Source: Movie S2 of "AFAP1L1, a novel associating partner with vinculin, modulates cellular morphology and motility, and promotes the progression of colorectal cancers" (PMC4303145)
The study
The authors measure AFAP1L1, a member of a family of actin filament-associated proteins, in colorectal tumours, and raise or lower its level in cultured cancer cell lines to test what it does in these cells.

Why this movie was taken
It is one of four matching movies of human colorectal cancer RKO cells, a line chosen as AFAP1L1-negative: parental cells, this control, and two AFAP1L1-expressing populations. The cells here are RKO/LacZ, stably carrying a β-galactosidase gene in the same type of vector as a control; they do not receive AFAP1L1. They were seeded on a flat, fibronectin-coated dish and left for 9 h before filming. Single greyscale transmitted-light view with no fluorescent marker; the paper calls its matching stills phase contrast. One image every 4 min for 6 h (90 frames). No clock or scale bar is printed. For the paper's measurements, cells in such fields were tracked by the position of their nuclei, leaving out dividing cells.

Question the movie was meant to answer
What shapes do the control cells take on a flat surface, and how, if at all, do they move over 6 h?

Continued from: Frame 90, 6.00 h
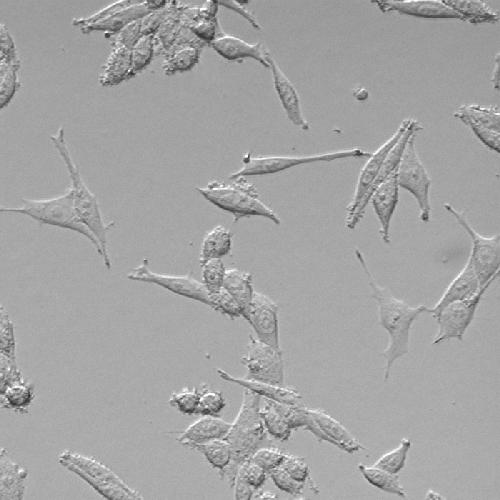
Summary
RKO/LacZ cells behave as contractile bodies held by a few adhesion sites. Integrin adhesion, actin-driven protrusion and myosin contraction are the probable machinery, although none was labelled. Already attached at 0.00 h as spindles, polygons, a four-armed cell and knobbly compact cells, they kept switching shape. The stellate cell advanced by 1.48 h, lost that contact by 1.75 h, turned to its spindle neighbour, reversed near 3.5 h, shifted again at 4.38–4.45 h, and ended close to its start: its nucleus went about two rounded-cell diameters out but finished little more than half a diameter away. The central cluster loosened and repacked; its cap cell peeled off by 3.03 h and repeatedly rejoined and left its neighbours, so cohesion was weak here, although thin contacts could bear tension. The matching parental movie keeps one compact island for 6 h, so cohesion may depend on crowding.

Division supplied much of the change, with at least eight seen between 0.67 and 5.60 h. Cells rounded, split and usually respread, with visible pinching at 2.83, 3.17 and 3.57 h. The large spread cell rounded by 3.91 h, jumped to the cluster by 3.98 h and had divided by 4.52 h. Other cells rounded and flattened without dividing.

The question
The movie answers it partly. Shape is clear: control cells are mixed, with spindles, polygons, stellate and compact blebby cells side by side at 0.00, 3.51 and 6.00 h, so elongation occurs without added AFAP1L1. They also move, mostly by short, reversible advances, as the stellate cell shows at 0.94–1.75 h and 3.51–4.45 h. The two crossed spindle cells stay crossed for 6 h, while their bodies slide along their own axes by roughly a rounded-cell diameter. The largest sudden jumps, at 3.91–3.98 and 4.99–5.06 h, were probably recoil of rounded cells rather than crawling. Speed and persistence need nuclear tracking and a scale, and any AFAP1L1 effect needs the matching movies compared the same way.

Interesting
First, some process tips outlast many body movements. The stellate cell's upper tip extends and retracts by almost a rounded-cell diameter until about 3.7 h, then stays within about half a diameter to 6.00 h while the body swings back and forth. A long-lived adhesion may confine the cell; I am confident of the late steadiness, less of its cause. Live paxillin or zyxin imaging and laser cutting of the process would test it.

Second, rounded cells jump, probably along tethers, before dividing: one by 3.98 h, dividing by 4.52 h; another by 5.06 h, dividing by 5.60 h. In other cells, retraction fibres hold mitotic cells to the dish and guide daughters back into the mother's footprint (PMC7614879). Here fibre recoil may instead move the division site. The sequence is clear in two cells, the force is inferred. Cutting tethers, inhibiting myosin and labelling active integrin would help.

Third, sibling pairs recover unevenly: the lone pair flattens within about 12 min, the chain pair takes about 24 min, and the polygonal-group pair is still round and blebby after 28 min. Crowding could slow them, but a pair among neighbours in the bottom group, born at 3.24 h, was already flattening by 3.51 h, so residual cortical tension may matter more. Isolated versus confined divisions on fibronectin micropatterns, with labelled myosin, would separate these.

